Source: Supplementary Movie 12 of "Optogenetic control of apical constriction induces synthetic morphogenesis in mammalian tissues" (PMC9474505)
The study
The authors split Shroom3, a regulator of apical constriction, into two parts designed to bind each other under blue light (OptoShroom3): GFP-NShroom3-iLID and SspB-mCherry-CShroom3. They test what light stimulation does to the shape of cultured epithelia and organoids.

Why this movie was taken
It tests the tool in human neuroectodermal organoids, made from iPS cells stably expressing both parts, whose apical side faces outward. Part of the organoid border is stimulated with a 488 nm laser; white polygons mark the stimulated area. After a title card, top left is a greyscale image, apparently transmitted light; top right is SspB-mCherry-CShroom3 (red) with a coloured outline, probably coding local curvature (no colour key visible). The graph below shows average measured curvature (per µm; N = 8, shading probably s.d.) and an "expected curvature" line against orientation, with 0 degrees the centre of the stimulated area. A clock in minutes is printed, ending at 90 min. Exact stimulation times, frame interval and scale are not given here.

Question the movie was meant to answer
Does local light stimulation affect the organoid's outline, and if so where and when?

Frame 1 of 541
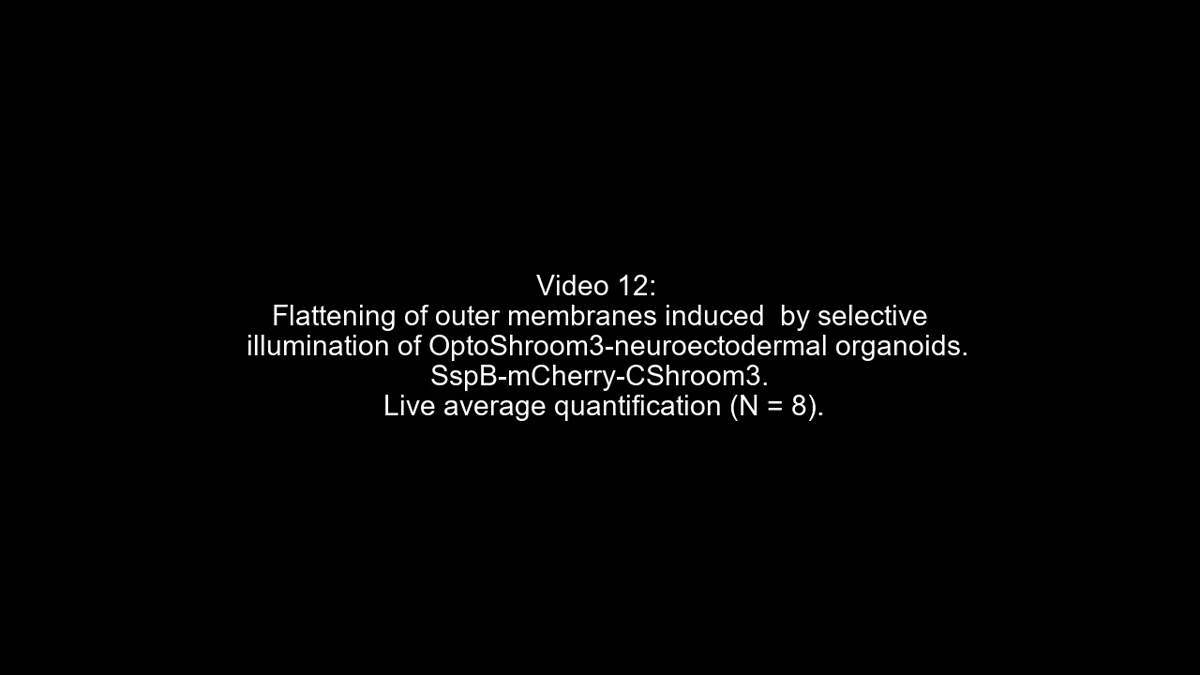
The system is a human neuroectodermal organoid, an epithelium derived from iPS cells whose cells turn their apical surfaces outward, so the organoid's outline is the apical surface. In vertebrate epithelia, Shroom3 binds apical junctional actin through its N-terminal half and recruits Rho kinase through its C-terminal half. Rho kinase then activates myosin II, and the actomyosin belt narrows the apex, as in neural tube folding.

OptoShroom3 splits these jobs. GFP-NShroom3-iLID should sit at apical junctions, while SspB-mCherry-CShroom3 should stay largely unbound in the dark. Blue light opens iLID, SspB binds it, and the Rho kinase-recruiting half arrives at the apex. This binding reverses within minutes at most in the dark, so the contraction should be reversible too.

The experiment asks whether tension raised in one part of the border changes tissue shape. With the apex outside, constriction should shrink the convex face, so the lit stretch should flatten or even dent inward, whereas apex-inside tissue would fold the other way.

No organoid is visible yet, so its resting state cannot be judged. The title card announces flattening of the outer membranes, averaged over eight samples, but that is the authors' conclusion, still to be tested against the outline and its timing.

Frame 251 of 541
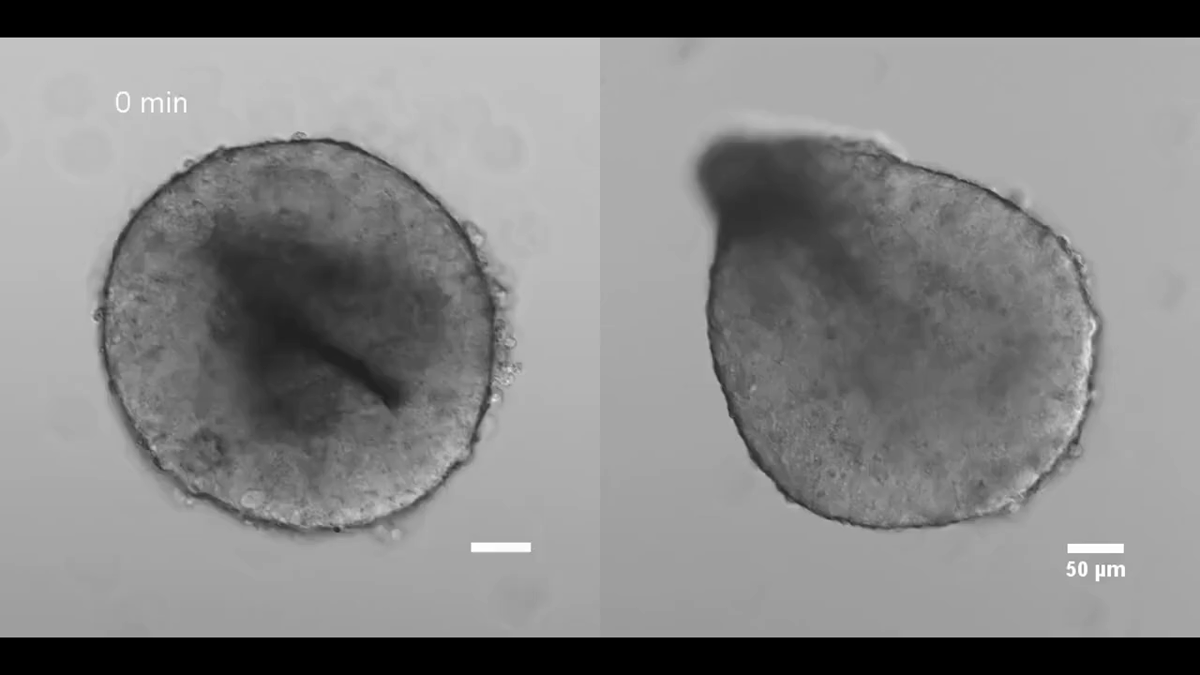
At the start of the recording the organoids look mechanically balanced. One is nearly round, about 330 µm across if its unlabelled bar is also 50 µm, and its border bulges outward smoothly with only shallow irregularities. A radius near 165 µm means a curvature of roughly 0.006 per µm, the value that local flattening would have to lower. The second organoid is rounded but tapers into a dense, out-of-focus bulge, so its curvature already varies before any visible response.

The smooth convex outline suggests that apical tension is fairly even and is balanced by resistance from the tissue beneath or fluid inside, though neither force is measured here. The dark interior is probably thicker or folded tissue. Small rounded cells clinging outside, probably shed or dying, are not part of the epithelium.

No stimulated area is marked and no CShroom3 signal is shown, so this time point gives only a baseline: neither recruitment nor shape change can be judged yet.

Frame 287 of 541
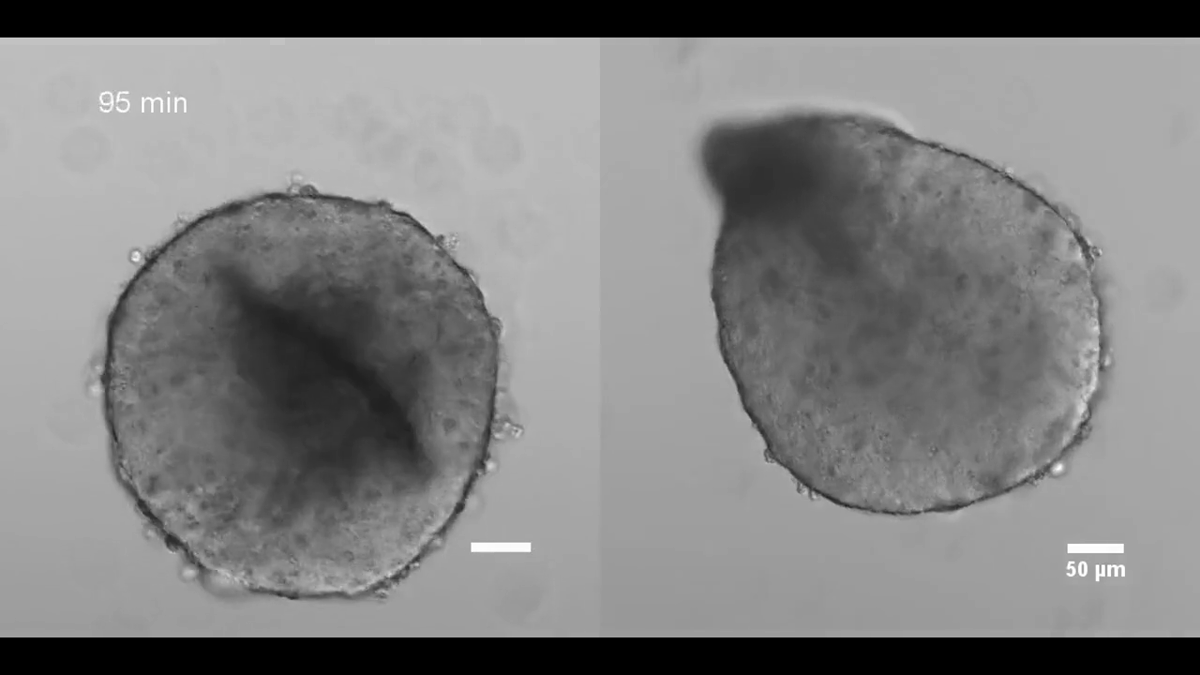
Light was delivered to one stretch of each organoid's border, and the lit apical surfaces begin to lose their bulge within about 5 to 10 min of being marked. The stimulation areas are marked from 20 to 75 min. In the tapered organoid, mean curvature along roughly 150 µm of the lit flank is about 0.0066 per µm at 15 min, 0.005 at 25 min and 0.003 by 65 min. This fits CShroom3 recruitment raising apical actomyosin tension, which would shorten the outer face against the basal side, but recruitment is not imaged here, and rounded cells clinging to the flank make its edge less certain.

The round organoid is weaker evidence. Its lit border also straightens by 35 to 45 min, but by about 50 min a corner forms on its unlit, opposite side. Between 75 and 80 min, just as the light ends, the organoid itself jumps about 40 µm past an unmoving background and its dark inner fold changes shape, so it has probably rolled or tilted and now shows a different section. Some of its straight stretches at 95 min could therefore be spontaneous remodelling.

Both lit flanks regain some convexity by 95 min, the tapered one to about 0.004 per µm. This fits apical tension falling as iLID unbinds, with tissue shape recovering only partly in the time shown.

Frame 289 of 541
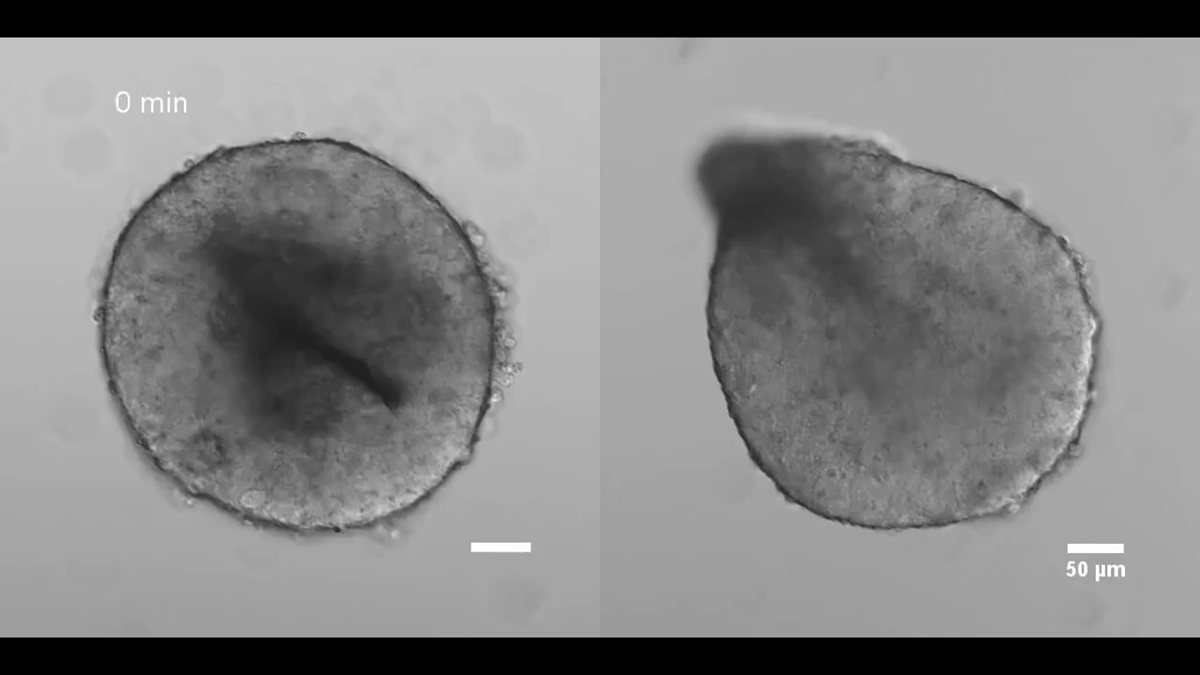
The organoids have not suddenly rounded up: the clock returns to 0 min because the recording starts again, so this is the resting state, not relaxation after light. It does allow a direct comparison of start and end.

Over 95 min the round organoid keeps nearly the same width, about 325 µm, and is only slightly taller, while its smooth convex border becomes a series of straighter stretches joined by blunt corners. The section therefore does not collapse, which argues against large fluid loss and fits tension redistributed within the epithelium. However, straightening is not confined to one stretch, the organoid ends about 50 µm away, and its inner fold looks longer. Rolling or spontaneous remodelling therefore remains a serious alternative to Shroom3-driven constriction.

The tapered organoid shifts much less and changes shape more subtly, so it is the better test. With no stimulated area marked here, this comparison cannot separate a light response from drift.

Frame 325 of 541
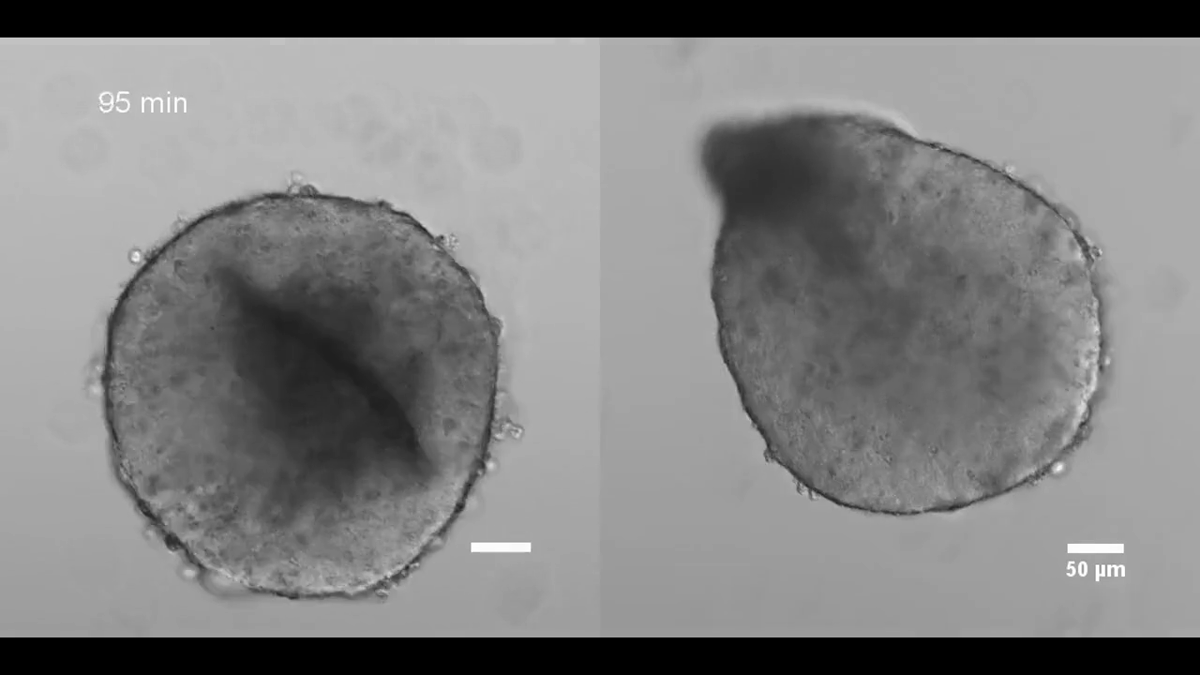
The same recording replays, so it adds timing rather than independent evidence. Light reaches about 45 µm of border in the round organoid and 70 to 75 µm in the tapered one, marked from 20 through 75 min, a patch probably many cells wide.

In the tapered organoid, the lit flank begins to flatten between 20 and 25 min and goes on straightening for about 40 min. Slow shortening of many apices against a stiff, thick epithelium would fit. By 90 to 95 min, after the light, the flank is bulging outward again but remains flatter than at the start, so part of the change depends on continued stimulation, while the rest relaxes more slowly or has become fixed. An unlit flank also becomes more angular, so some remodelling does not need local light.

The round organoid is probably turning well before its late jump: between 45 and 75 min its inner fold lengthens and thickens while a rounded internal structure fades from view. Its lit border is straighter from about 35 min, but a changing section could produce some of that too. Apical recruitment of CShroom3 remains unseen here.

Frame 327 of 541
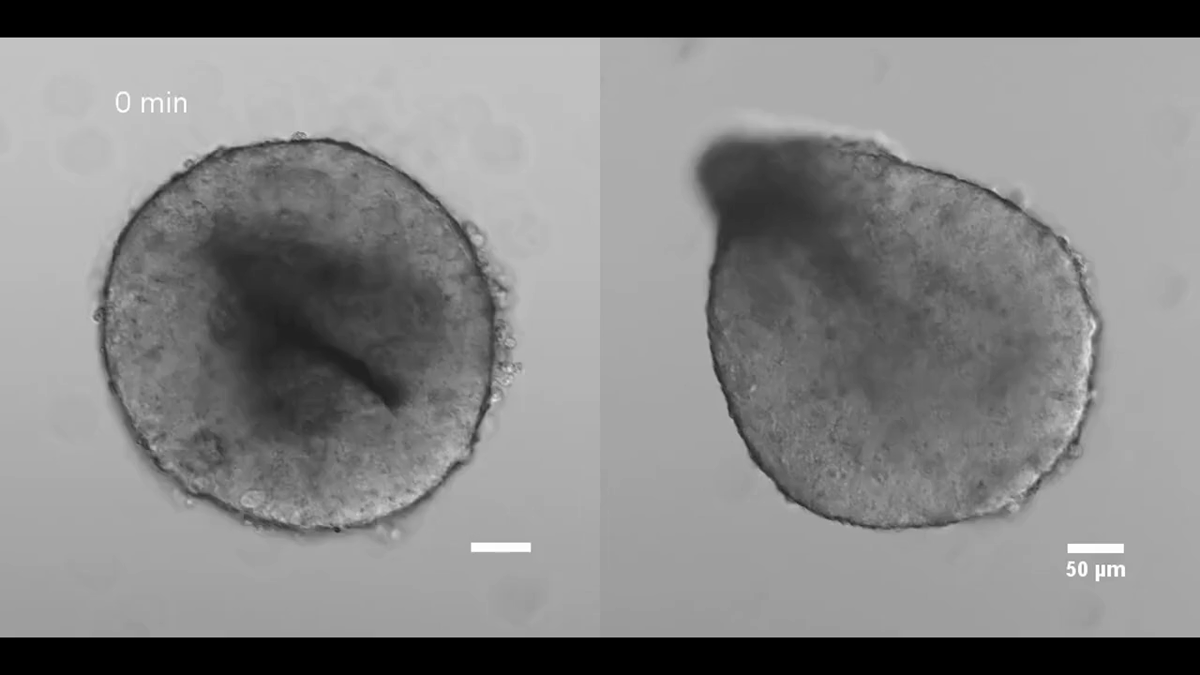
The organoids have not relaxed or regained their roundness: the clock returns to 0 min because the same recording starts again, so the unlit resting state now sits beside the 95 min end state. This adds no new sample and no recovery data.

The comparison does sharpen one point. The round organoid's inner fold keeps nearly the same direction, changing by perhaps 10 degrees, while it looks longer at 95 min and two rounded structures near the lower border are no longer visible. The organoid has therefore probably tilted out of the focal plane rather than spun within it, although real growth or deepening of the fold could contribute. Tilting would expose a different section of epithelium, so its more angular outline cannot be credited to Shroom3-driven apical tension alone. The tapered organoid differs by only about 15 µm in position, so its subtler straightening remains better evidence, still without visible CShroom3 or an unlit control.

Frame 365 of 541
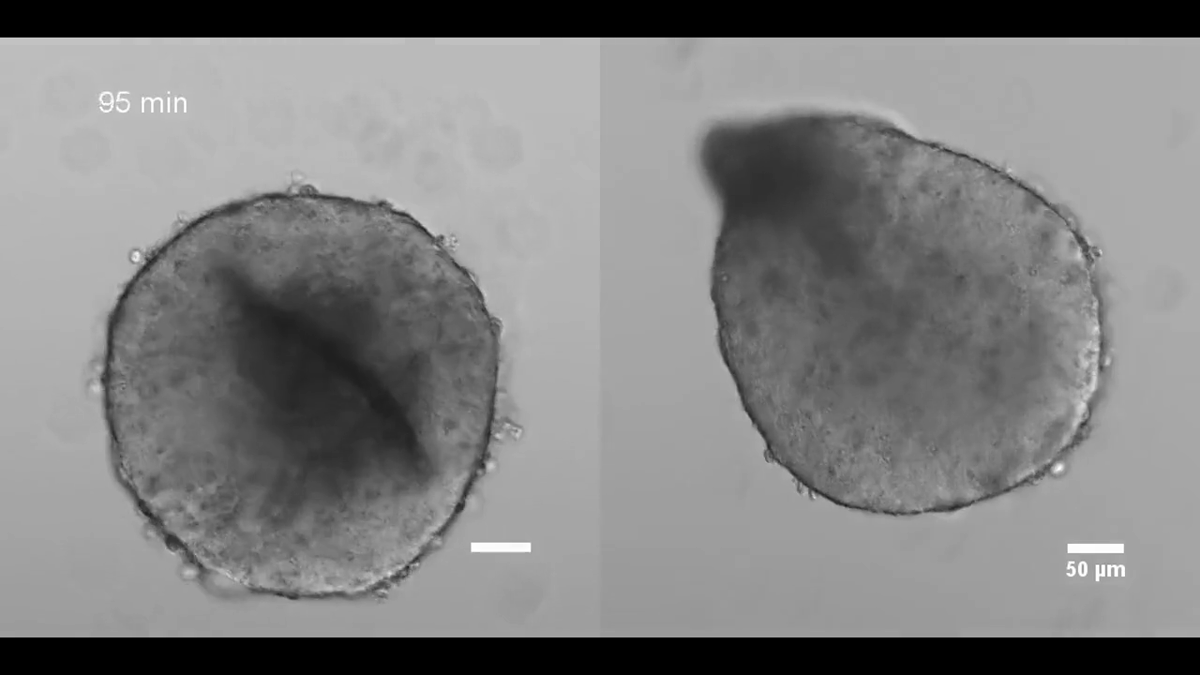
The same recording plays a third time, so this is no independent repeat, but following the lit tissue refines the reading. In the round organoid, the border inside the stimulated area is clearly straighter by 35 to 45 min, well before the jump of about 40 to 45 µm between 75 and 80 min, so tilting need not explain its flattening. Rounded cells clinging to the lit border stay beside it through the jump but slide about 10 µm along it, so the lit patch probably remains in view while the organoid rolls slightly. The opposite, unlit flank is also straight and cornered, which still argues for additional remodelling.

In the tapered organoid, the lit flank straightens while a blunt shoulder sharpens beside it. Apices shortening in one patch would probably do this, flattening the patch and passing curvature to its neighbours.

After the light, both flanks begin to bulge again by 95 min without regaining their full starting curvature. Light-dependent tension that relaxes over tens of minutes would explain this, although the changed section makes the round organoid's recovery less certain. CShroom3 recruitment remains unseen.

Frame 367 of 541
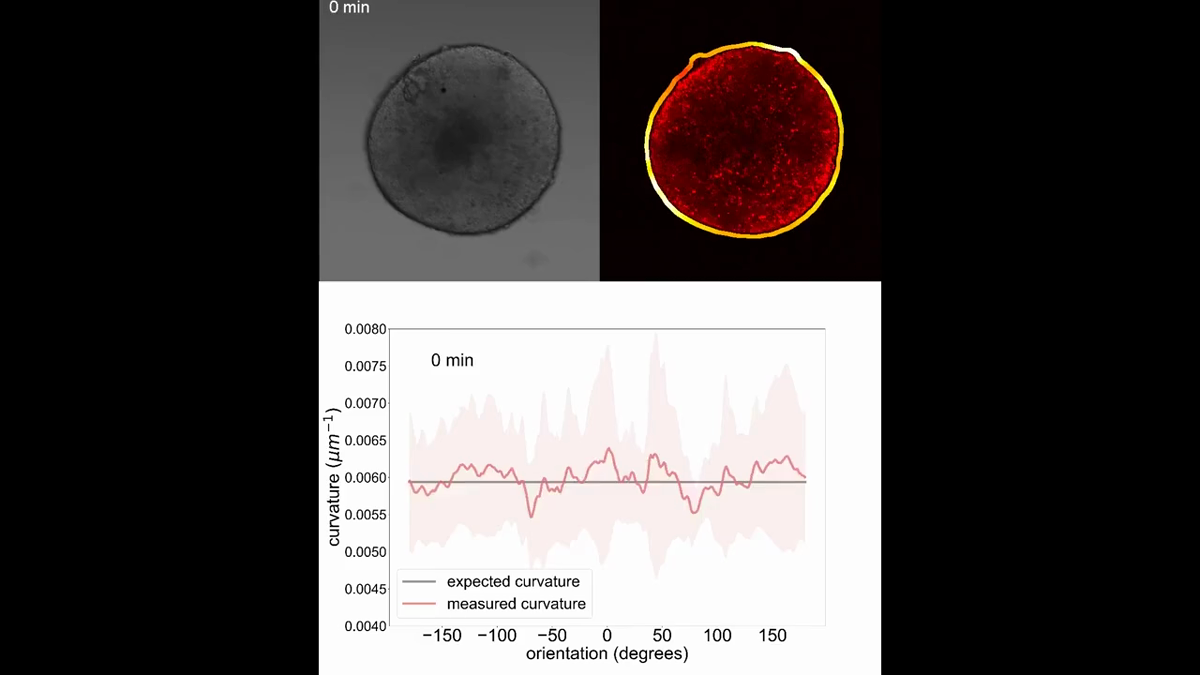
Before light, the organoids' apical surface behaves on average like that of a sphere under even tension. Another, nearly round organoid appears at 0 min with no stimulated area marked. Across eight samples, mean curvature stays at about 0.0055 to 0.0064 per µm, close to the expected 0.0059, presumably that of a circle about 168 µm in radius. The future lit sector is, if anything, slightly more curved than expected, averaging about 0.0062, and the dips near -70 and 80 degrees predate any light, so neither can later be credited to Shroom3.

SspB-mCherry-CShroom3 is finally visible, spread through the tissue with many bright puncta, possibly aggregates or lysosomal mCherry. Its signal is stronger in a broad, uneven rim than in the core, which may reflect tissue thickness as much as protein distribution. No thin apical line stands out, as expected in the dark, although the drawn outline could hide one.

Alignment to the light also helps with my earlier worry: random tilting or remodelling should average out, whereas light-driven constriction should lower curvature around 0 degrees. Individual organoids vary widely, however, by roughly 0.001 per µm.

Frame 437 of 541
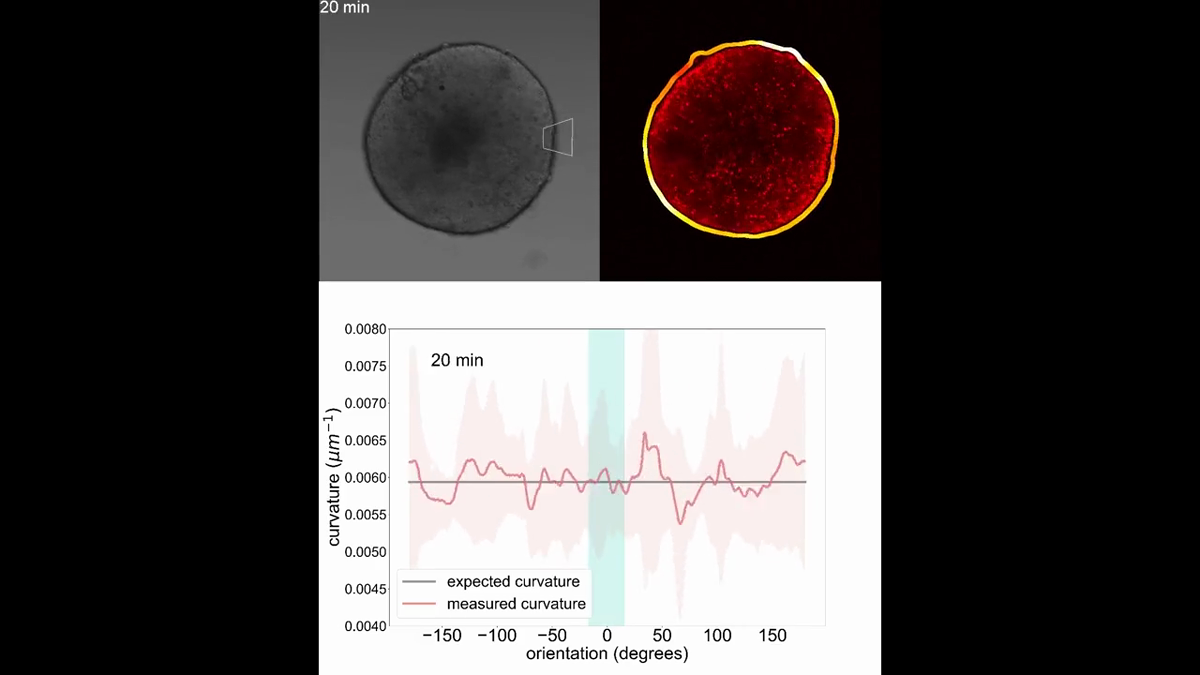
Lit apical surfaces flatten where light falls, beginning at once and building for most of an hour. The stimulated area is marked from 15 to 70 min. Averaged over eight organoids, mean curvature in the lit sector (about ±16 degrees) is 0.0062 per µm through 15 min, already 0.0059 at 20 min, 0.0055 at 40 min and 0.0052 at 60 min, when its lowest points reach 0.005. Flattening aligned to the light strengthens the case for light-driven apical constriction and weakens random tilting as the general explanation.

In the example organoid, the lit border pulls inward by 20 min and is flat to slightly dented from 30 to 75 min. CShroom3 brightens just beneath this border within 5 min, reaches about a fifth above its dark level by 25 min and falls back by 80 min. No other sector shows such a matched rise and fall, so the Rho kinase-recruiting half probably accumulates at the apex, although the drawn outline hides the apex itself and puncta add noise.

With light off, the dent begins to fill at 80 min as CShroom3 leaves, and averaged curvature climbs to 0.0056 by 90 min. Recovery is only about half complete, probably because myosin tension and tissue shape relax more slowly than iLID unbinds.

The current 20 min time point is a replay, so the renewed roundness is not recovery.

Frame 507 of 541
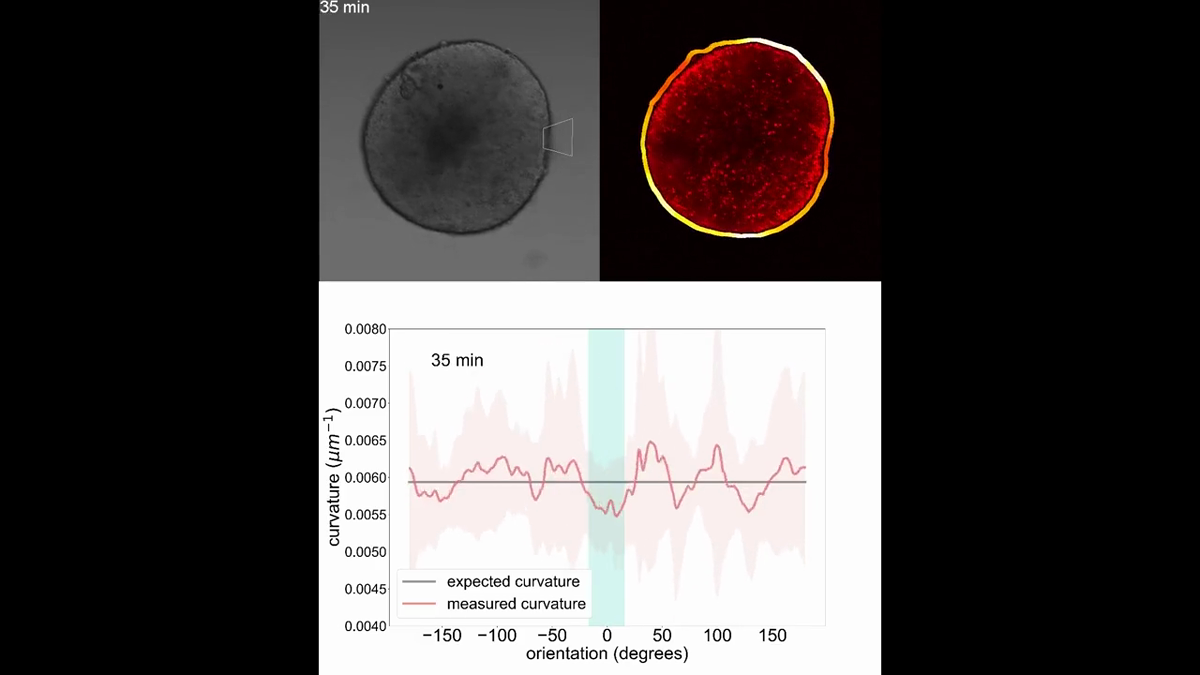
The lit epithelium starts to flatten without a resolvable lag, then bends gradually. The image at 15 min carries the stimulation mark but looks unlit: average curvature in the lit sector is still 0.0062 per µm and CShroom3 at the border is unchanged, so light probably begins just after it. By 20 min both have responded. About a quarter of the average flattening is complete by then, half by 30 min and nine tenths by 55 min. In HeLa cells, iLID recruits SspB with a half-time of about 5 s (PMC10393062), and CShroom3 at this border nears its plateau within 10 min, so the slow steps are probably Rho kinase and myosin building tension and the tissue bending against its own stiffness. The example organoid is quicker, losing over half its lit bulge within 5 min.

The neighbouring tissue takes up the lost curvature. Although a bulge near 40 degrees existed before light, average curvature between about 20 and 100 degrees on both sides climbs together from 0.0059 to 0.0061 as the lit sector falls. The shift is small beside the spread among organoids, but its symmetry and timing fit passive bending around a contracting patch.

At 75 min the area is no longer marked, yet CShroom3 is still high and the trough persists near 0.005, so light probably ended just before. The 35 min state is a replay, not a second stimulation.

